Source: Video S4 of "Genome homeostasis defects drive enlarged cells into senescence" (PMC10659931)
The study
The authors hold cultured human cells in G1 with the Cdk4/6 inhibitor palbociclib. Arrested cells keep growing without dividing, unless growth is limited by crowding or the mTOR inhibitor Torin1. They then wash out the drug and compare how enlarged and size-constrained cells behave.

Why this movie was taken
It shows enlarged hTERT-RPE1 cells, palbociclib-arrested for about a week at low density, transfected with non-targeting control siRNA and released from the drug. Companion movies show size-constrained cells and p53 knockdown. The cells express FUCCI cell-cycle reporters: mCherry-Cdt1(30-120), magenta, marks G1 nuclei; mAG1-geminin(1-110), green, accumulates once a cell has entered the cycle (S/G2/M). Fluorescence is overlaid on brightfield. Single panel, 20x air objective, widefield. Imaging began right after washout; the methods give frames every 5 to 6 min and the related experiment ran 48 h, but the movie's exact span is not stated. No clock or scale bar is visible.

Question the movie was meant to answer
After the drug is removed, what do individual enlarged cells do in the cell cycle, and when?

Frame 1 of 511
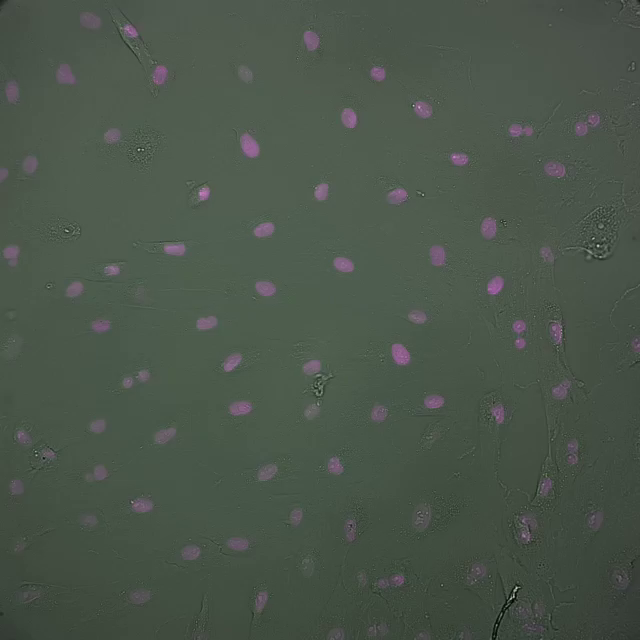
These RPE1 cells are a population parked in G1 and about to be released. Palbociclib blocks Cdk4/6, so Rb stays bound to E2F and the genes for S phase stay off, but mTOR-driven growth continues, and a week without division has left the cells oversized. FUCCI reads their position: mCherry-Cdt1(30-120) accumulates in G1 and is destroyed by SCF-Skp2 once S phase begins, while APC/C-Cdh1 destroys mAG1-geminin(1-110) until cells commit to the cycle. Washout lets Cdk4/6 act again; the experiment asks whether cells this large can phosphorylate Rb, replicate and divide, or whether excess size, probably through stress signalling and p53-p21, holds them back or pulls them out later.

Right now the arrest looks nearly uniform: almost every nucleus carries mCherry-Cdt1, none is clearly geminin-positive, and no cell is rounded for mitosis. The nuclei lie far apart because each sits in a broad, thin cell whose edges barely show in brightfield, as expected after low-density growth. A few nuclei hold little Cdt1 reporter without geminin, which probably reflects variable expression rather than S-phase entry. Several small nuclei sit in close pairs, possibly binucleate cells that predate release, though neighbouring cells cannot be excluded.

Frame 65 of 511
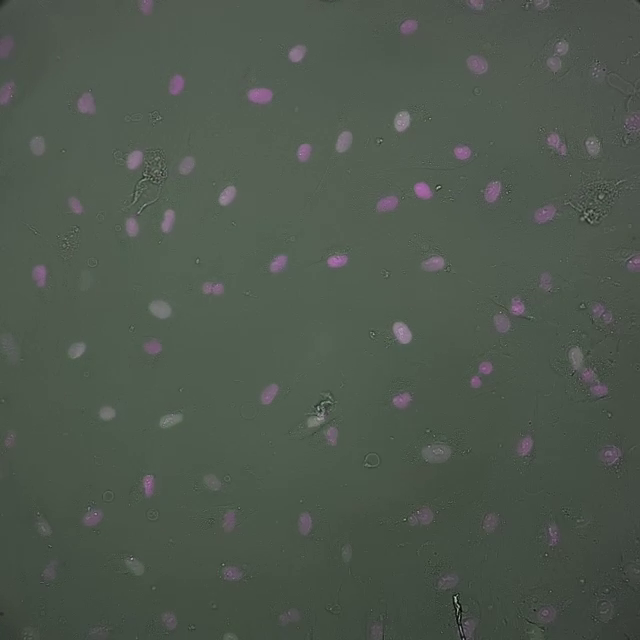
The first enlarged cells are leaving G1, but not in step. In a minority of nuclei the geminin reporter has risen over a still-present Cdt1 signal, turning them pale, while most remain Cdt1-only. The shift is faint until about two-thirds of the way through this interval, then clearer. At 5 to 6 min per frame, that is about 5 to 6 h after washout. The lag probably reflects Cdk4/6 and then Cdk2 phosphorylating Rb, E2F genes switching on and APC/C-Cdh1 shutting off, which lets geminin accumulate before SCF-Skp2 clears Cdt1.

Large nuclei are among both responders and non-responders, so size alone does not visibly decide timing. Differences in p21 or in Cyclin D or E could, but are not reported here.

Some paired nuclei have travelled together, and one pair near the edge pales together, which strengthens the binucleate reading. The cells migrate actively, and no mitosis is evident in the sampled frames.

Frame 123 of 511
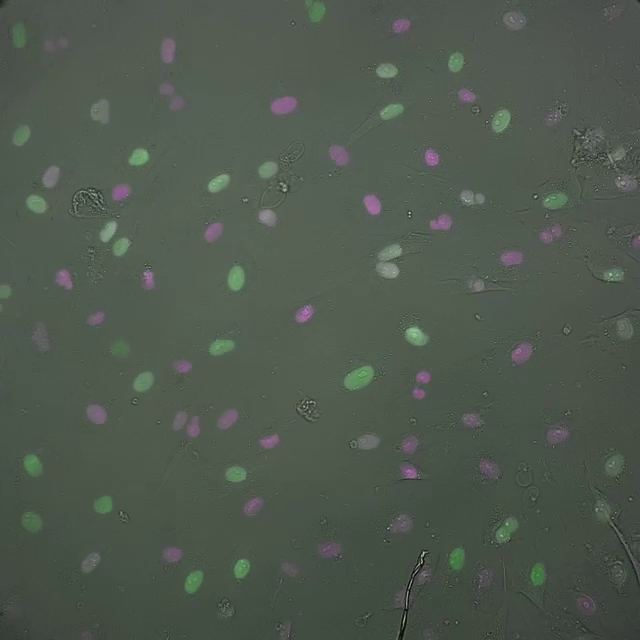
The early responders have now passed from the G1/S overlap into S phase or beyond. As Cdk2 activity rises, SCF-Skp2 probably clears the Cdt1 reporter, while inactive APC/C-Cdh1 lets geminin build up. One large nucleus near the centre shows the order: mostly Cdt1-positive at the start, it becomes evenly mixed, then geminin-dominated over about 4 to 5 h. By roughly 10 to 12 h after washout, about a third of nuclei are mainly geminin-positive. FUCCI cannot separate S from G2 here.

Entry is still staggered. Nuclei that were Cdt1-only have since turned pale, including two neighbours near the centre, while many others remain Cdt1-only. The largest nucleus is now strongly geminin-positive, but another large one is not, so nuclear size still does not predict timing.

One close pair has gained geminin together and another has stayed in G1 together, which suits a shared cytoplasm. Geminin-positive nuclei remain intact, and I see no mitosis or division.

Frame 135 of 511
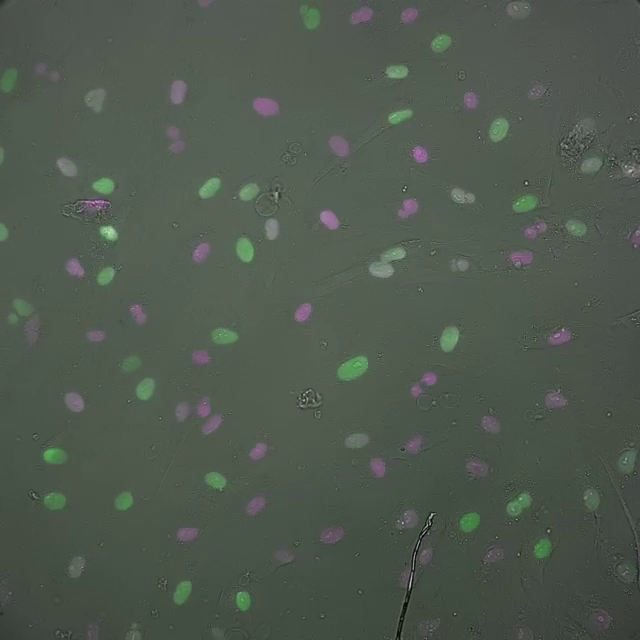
The enlarged cells keep moving along the same path, with no sign of mitosis in this interval of a little over an hour. The clearest advance is in nuclei already in the overlap state. Several, including one near the top and a few left of centre, shift from pale to more geminin-dominated, as expected if SCF-Skp2 is clearing Cdt1 while APC/C-Cdh1 stays off. Many others remain Cdt1-only, and I see few clear new entrants. Of two neighbouring pale nuclei near the centre, one gains geminin ahead of the other; they slide past each other, suggesting separate cells on their own clocks.

At the left, a Cdt1-positive nucleus moves into a piece of debris and flattens as the debris elongates, probably because the migrating cell pulls on it; death is not excluded. A geminin-positive nucleus beside it becomes smaller and brighter. Squeezing or early chromatin condensation could explain this, but no rounding or division follows yet.

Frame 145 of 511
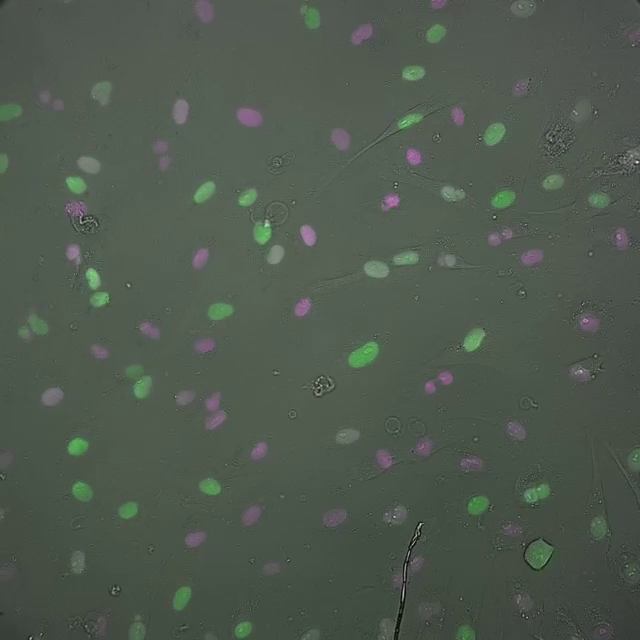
The first enlarged cell is entering mitosis, roughly 12 to 14 h after washout. At the lower right, a strongly geminin-positive nucleus stays compact for about half the interval. Within about two frames its reporter then spreads through a broad, angular cell body, which over the next few frames contracts into a smaller, dark-edged polygon. Cdk1-cyclin B probably broke down the nuclear envelope, freeing geminin into the cytoplasm, while adhesions loosened and the cortex tightened; the corners may mark remaining attachments. Geminin persists, as expected before APC/C destroys it. Nuclear rupture in a dying cell is less likely, but division is not yet shown.

Other geminin-positive nuclei stay intact, including the largest, so G2 exit is staggered too. Overlap nuclei near the centre keep shifting toward geminin, while many remain Cdt1-only.

At the left, the bright, compact nucleus elongates without rounding, favouring squeezing over condensation. The Cdt1-positive nucleus pulls clear of its debris and becomes less flattened, which supports deformation, though it looks mottled.

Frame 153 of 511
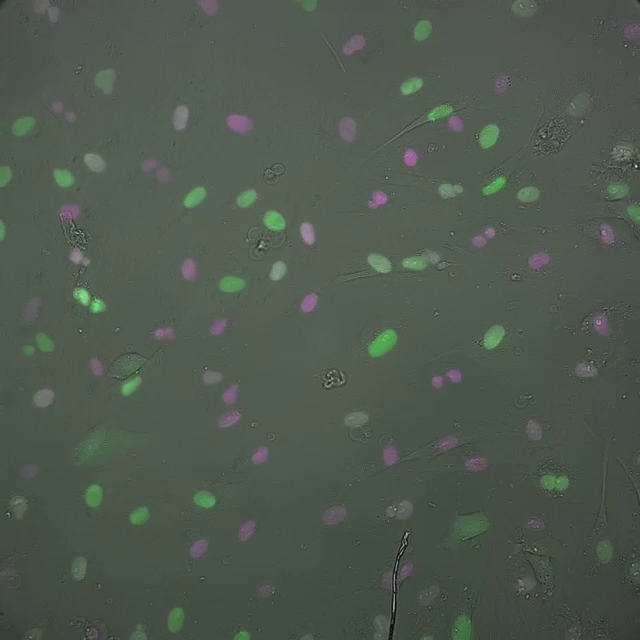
The first enlarged cell completes division, confirming the mitotic reading and excluding nuclear rupture. The lower-right cell rounds further, then within two frames is cleaved into two dark-edged lobes that still carry geminin. Over the next few frames the daughters flatten with ruffled edges and their reporter fades into background. This fits APC/C activation at anaphase, which destroys cyclin B and geminin, together with actomyosin cleavage and renewed adhesion. Reporter spread through thinner cells adds to the dimming. Cdt1 signal has not visibly returned in the daughters, probably because it needs time to be made again.

Three more cells, two at the left and one just beside the dividing cell, lose nuclear confinement of geminin late in the interval, probably as Cdk1 dismantles their envelopes. The lower-right one is already contracting. So at roughly 13 to 15 h, mitotic entry is becoming more frequent, yet the largest nucleus stays intact and many cells remain Cdt1-only. The compact, bright nucleus at the left still does not round.

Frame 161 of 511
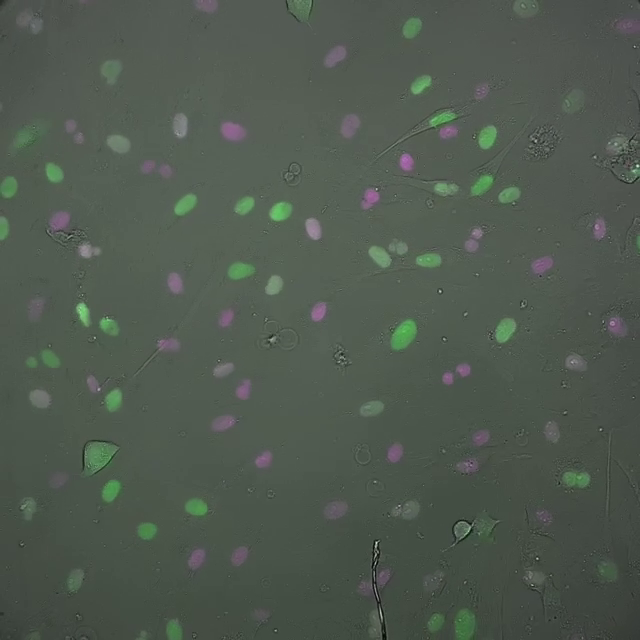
Mitosis is now spreading through the early responders, and two cells that had lost nuclear confinement of geminin go on to cleave. The one at the lower right contracts, rounds for a few frames, then splits into two lobes; by the end one daughter is still round while the other has spread, and both retain dim geminin. At the left, a cell with already faint geminin furrows into two unequal-looking lobes and flattens within one or two frames, leaving a thin process or retraction fibre. Its reporter is then lost against the background, so I cannot tell whether cytokinesis finished or the furrow regressed.

The other left-hand cell takes the whole 40 to 48 min just to contract into a dark-edged polygon, so mitotic pace varies; slower detachment of a very spread cell is one possible cause. Late on, a cell at the upper left disperses its geminin and one at the top edge contracts, both probably entering mitosis. The largest nucleus remains intact, and many cells stay Cdt1-only.

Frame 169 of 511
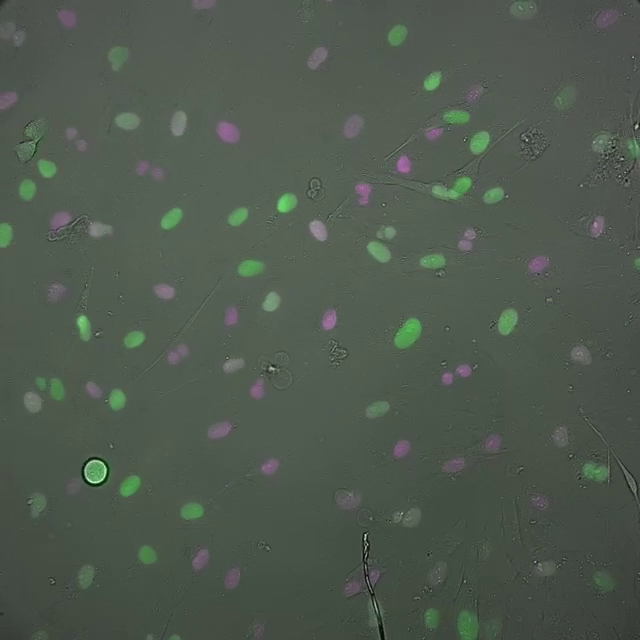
Two more released cells complete cleavage, confirming the mitotic entries suspected earlier, while a third stays in mitosis. The upper-left cell, its geminin already dispersed, contracts into a polygon and splits into two dim lobes within about 40 min, without ever becoming fully round. The top-edge cell appears as two round lobes within about one frame, then its daughters flatten and dim, as expected once APC/C destroys geminin.

The slow left-hand cell behaves differently. It loses its corners and rounds up over about 15 to 20 min, then stays spherical and geminin-positive without furrowing. Its last attachments have probably released while cortical tension and pressure hold the sphere. Retained geminin fits a time before anaphase; more than an hour of contraction and rounding could reflect slow spindle assembly with the checkpoint still on, but chromosomes are not labelled.

The lower-right daughters have flattened and faded. At roughly 14 to 17 h, the largest nucleus remains intact and many cells are still Cdt1-only, so division remains staggered.

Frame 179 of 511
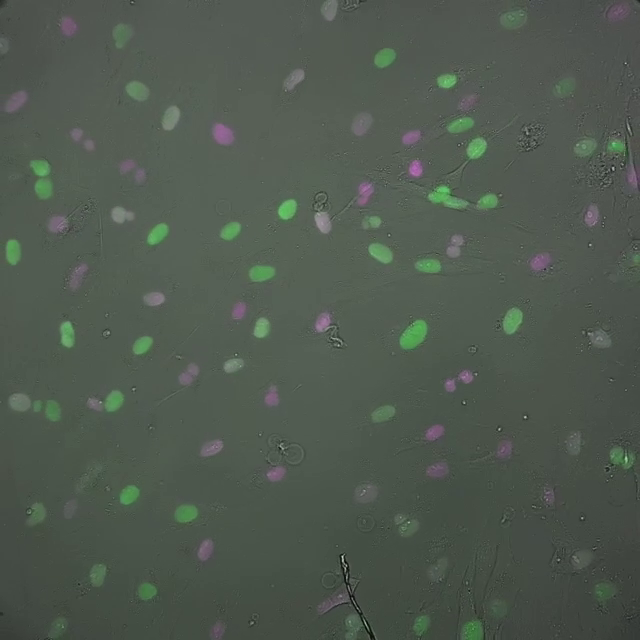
The slow left-hand cell has left mitosis, but whether it divided is unclear. It stays spherical and geminin-positive for the first 15 to 20 min, then shrinks in outline and pushes out a small protrusion on one side. Within about two more frames it lies flat as an elongated, granular patch, its geminin diffuse and fading. Rapid respreading fits falling Cdk1 activity, with the cortex relaxing and adhesions re-forming; thinning and APC/C-driven destruction probably both dim the reporter. I see no clear furrow or pair of daughters. After such a long mitosis, slippage or failed cytokinesis is possible, but a quick cleavage could have been missed and a faint second daughter lost in background.

The compact left-hand nucleus broadens and stays intact, further favouring squeezing over condensation. The upper-left daughters have faded into background. A pale nucleus left of centre edges toward geminin, while the largest nucleus remains intact and many cells stay Cdt1-only.

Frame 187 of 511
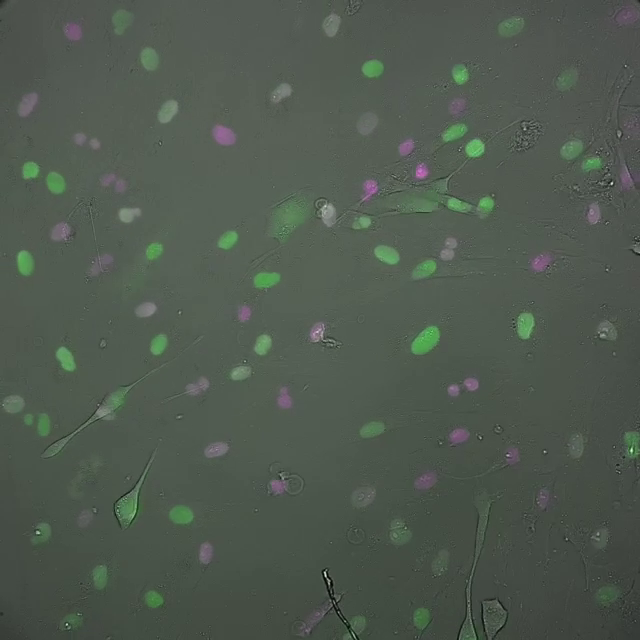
Mitotic entry now comes as a burst: at roughly 15 to 18 h after washout, at least five cells lose nuclear confinement of geminin within about 40 min, probably as Cdk1 activity crosses its threshold and dismantles their envelopes. One near the centre and two at the lower left go first, within a frame or so of each other, followed by one at the bottom and one in the central cluster. A nucleus at the left also shrinks within a diffuse geminin haze at the end, perhaps starting the same step.

Contraction then varies. The lower-left cells narrow within 10 to 15 min into a teardrop and a long spindle, and the bottom cell keeps a long tail. Remaining adhesions probably hold these processes while the cortex tightens. The central cell stays broad and flat for about 30 min, so envelope breakdown and rounding are only loosely coupled here.

No new cleavage is visible. The largest nucleus remains intact, and many cells stay Cdt1-only.

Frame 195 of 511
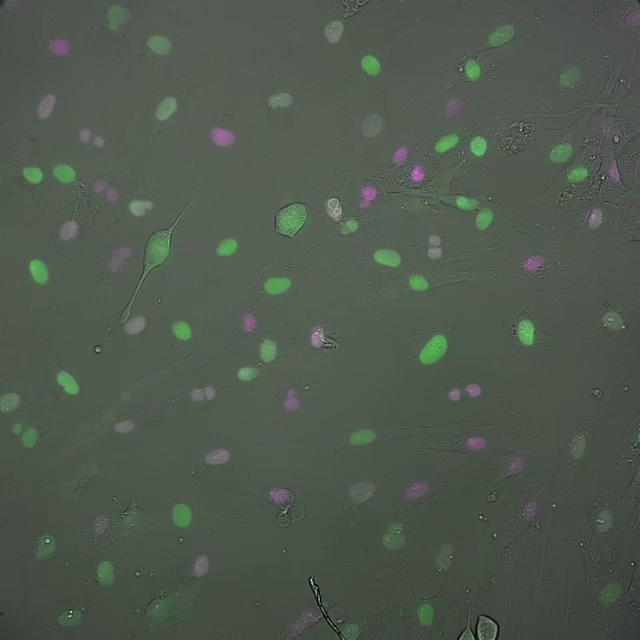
The mitotic burst is now reaching anaphase. The long, spindle-shaped cell at the lower left cleaves across its long axis without ever rounding, after staying contracted for about 20 to 30 min. Its spindle probably aligned with its shape and remaining attachments. Within about two frames both lobes lie flat along the old processes and their geminin has faded, as expected from APC/C activity plus thinning. The neighbouring teardrop cell shortens its tail, appears constricted in one frame, then respreads on the same schedule, so it probably divided too. The central-cluster cell also contracts, flattens and dims, but I cannot resolve two daughters.

Other cells are earlier in the sequence. The left-hand nucleus with the geminin haze loses confinement within a frame, confirming mitotic entry, and its cell narrows around two long processes over 30 to 40 min. The broad central cell finally draws into a compact polygon. A new lower-left nucleus disperses its geminin. At roughly 16 to 19 h, the largest nucleus is still intact and many cells remain Cdt1-only.

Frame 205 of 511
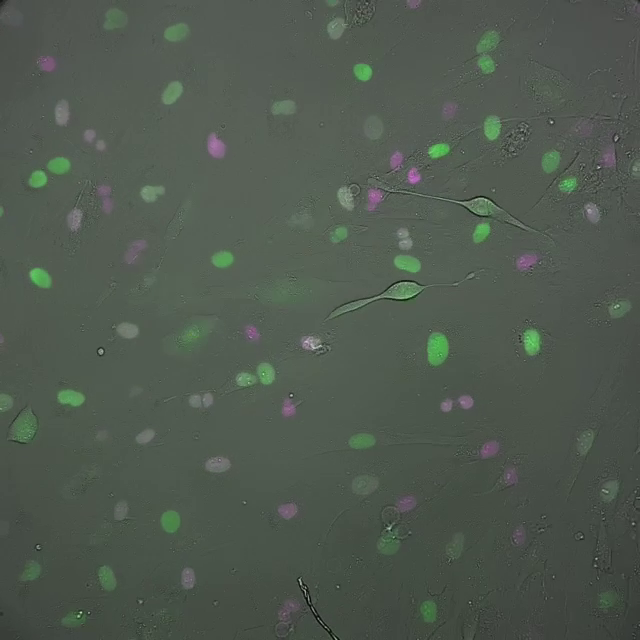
The mitotic burst continues at roughly 17 to 20 h: about five more cells lose nuclear confinement of geminin, probably as Cdk1 dismantles their envelopes. Two right of centre then draw into spindle shapes within about 15 min, their long processes probably held by remaining adhesions. At the left edge, a small and a larger geminin-positive nucleus disperse together into one cell body, which contracts into a single polygon. This suggests that the two shared a cytoplasm and one Cdk1 switch, so having more than one nucleus need not block mitotic entry. Two centre-left cells lose confinement only at the end.

Earlier entrants finish. The left-hand cell with two processes constricts in the middle and flattens into two faint, elongated daughters; a lower-left cell splits into two lobes and respreads. The broad central cell rounds, then within two frames lies flat with fading geminin and no visible furrow, so missed cleavage and failed division both remain possible. The largest nucleus stays intact, and some cells remain Cdt1-only.

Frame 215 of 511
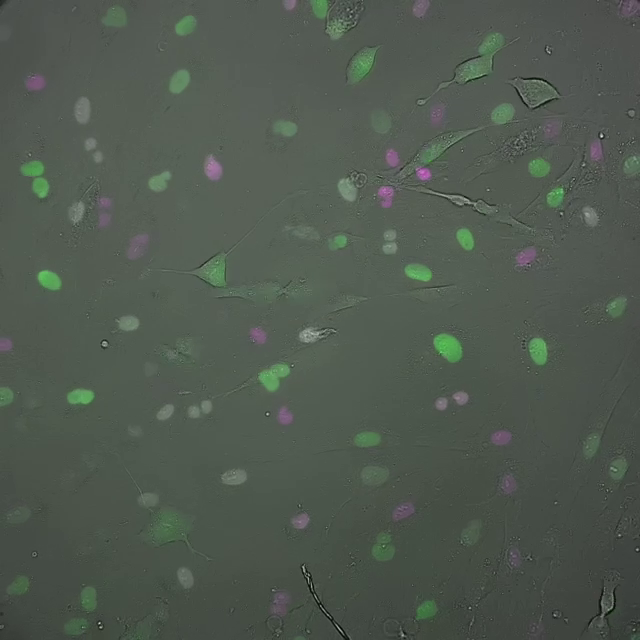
The mitotic burst now yields at least five cleavages at roughly 17 to 21 h. The two spindle-shaped cells right of centre looked alike and dispersed geminin only about two frames apart, yet one furrows about 55 to 65 min after dispersal and the other after about 75 to 90 min. Shape therefore does not set anaphase timing here; the spindle checkpoint probably waits longer in the second. The earlier cell's daughters flatten along its old processes and lose geminin within a few frames, as expected from APC/C activity plus thinning.

The suspected binucleate cell at the left edge separates into at least two lobes, so it can cleave, although chromosome segregation is invisible. One centre-left cell and another at the lower right also form two lobes; a second centre-left cell flattens across a pinched midpoint, probably after dividing.

About five more cells disperse geminin, probably at envelope breakdown. In the upper-right pair, one nucleus disperses while its neighbour stays intact, favouring separate cells. The largest nucleus remains intact, and some cells are still Cdt1-only.

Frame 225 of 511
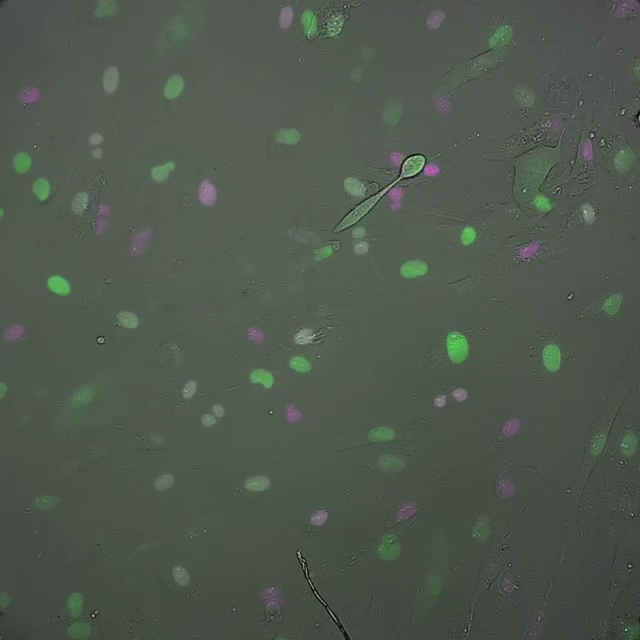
Mitosis continues at roughly 18 to 22 h, but one cell near the upper right takes a second way out of the geminin-positive state. Its intact nucleus fades to a pale trace in about an hour, without geminin dispersing and without the cell contracting. Early APC/C-Cdh1 reactivation in G2 probably destroys geminin there, so the cell skips mitosis.

At least four more cells disperse geminin, probably as Cdk1 dismantles their envelopes. The triangular left-of-centre cell splits into two lobes within about two frames. The top teardrop cell also splits within a frame, then flattens, and two small, faintly geminin-positive nuclei re-form. An upper-right cell compacts, constricts and splits about 15 min later. By contrast, the upper-right polygon and a lower-left cell flatten and fade without a resolved furrow.

Right of centre, an elongated cell contracts into a rounded body joined by a thin stalk to a second swelling. Both ends retain geminin, so the stalk is probably cytoplasm caught between attachments rather than completed cleavage.

The late-furrowing cell needs a caveat: one lobe shrinks to a tiny sphere while other material respreads, so it may have shed a fragment.

A close geminin-positive pair moves apart, indicating separate cells. The largest nucleus remains intact, and some cells stay Cdt1-only.

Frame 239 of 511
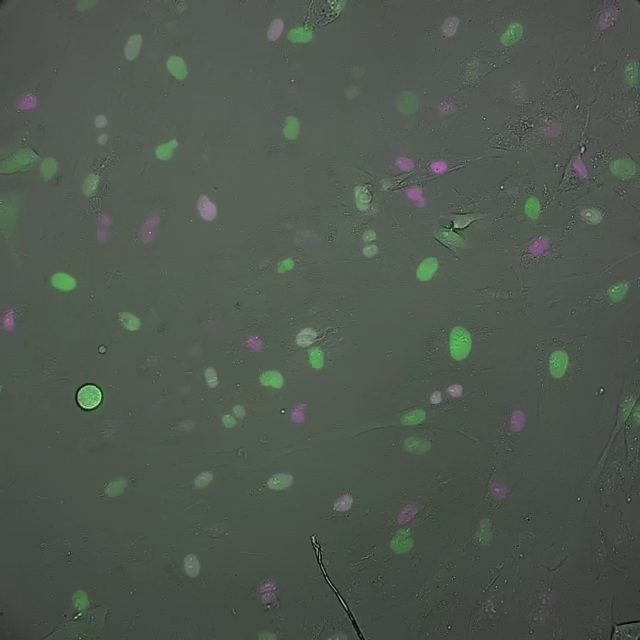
The mitotic wave continues at roughly 19 to 24 h, and one cell right of centre shows its sequence clearly. It disperses geminin after the first few frames, contracts to a teardrop, then a compact polygon, and by the end forms two dark-edged, separating lobes, about 55 to 65 min from probable envelope breakdown to cleavage. The top cell, the upper-right polygon and a bottom cell each also split into two lobes within one or two frames, then flatten and fade, as expected after APC/C activation. The stalked cell pinches across its rounded end for about a frame before respreading and dimming, so it probably divided there, with the far swelling left as a process.

A lower-left cell instead loses its corners and becomes a smooth sphere with geminin retained, probably still before anaphase.

New geminin dispersal at the left edge and bottom left leaves nearby nuclei intact, favouring separate cells there. Slower entrants still advance: two small, close pairs near the centre each shift toward geminin together, consistent with shared cytoplasm. The largest nucleus remains intact, and some cells stay Cdt1-only.

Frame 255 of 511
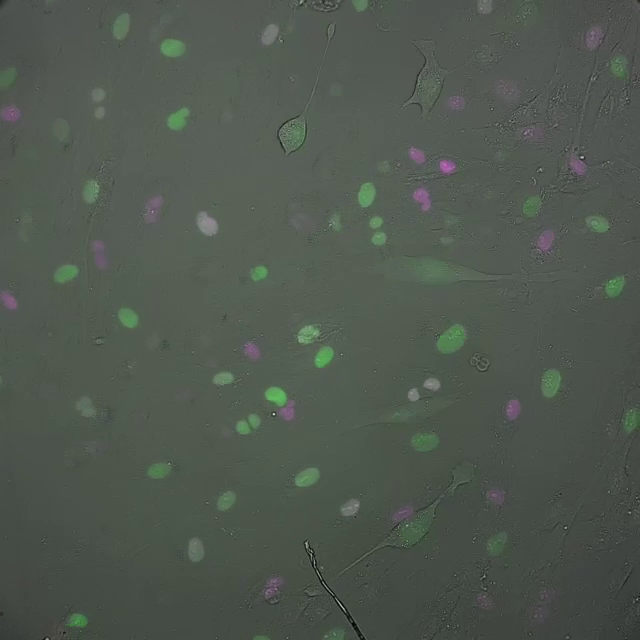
Mitosis continues at roughly 20 to 25 h, but the lower-left spherical cell leaves it apparently without dividing. It goes from sphere to one flat, spreading cell in two frames, with no furrow in between; within about 10 to 20 min a single pale nucleus re-forms at its centre and turns lobed over the next half hour. This suggests chromosomes re-enclosed without clean segregation, by slippage or failed cytokinesis.

Mitotic skipping also spreads. An intact left-edge nucleus fades almost to background over about an hour. The largest nucleus, a large one to its lower right, one right of centre and one at the left each fall to about half their geminin by the end, with no dispersal or contraction. Other geminin-positive nuclei hold or gain reporter, so bleaching does not explain it; APC/C-Cdh1 is probably reactivating in G2.

The cell right of centre respreads and dims after cleavage. Of two left-edge mitotic cells, the upper splits into two lobes, while the lower becomes a polygon and flattens without a furrow.

At least five more cells disperse geminin, probably as Cdk1 dismantles their envelopes. Two near the top contract, one trailing a long, bulb-ended process probably held by an adhesion. Both small central pairs shift further toward geminin in step, supporting shared cytoplasm. Some cells remain Cdt1-only.

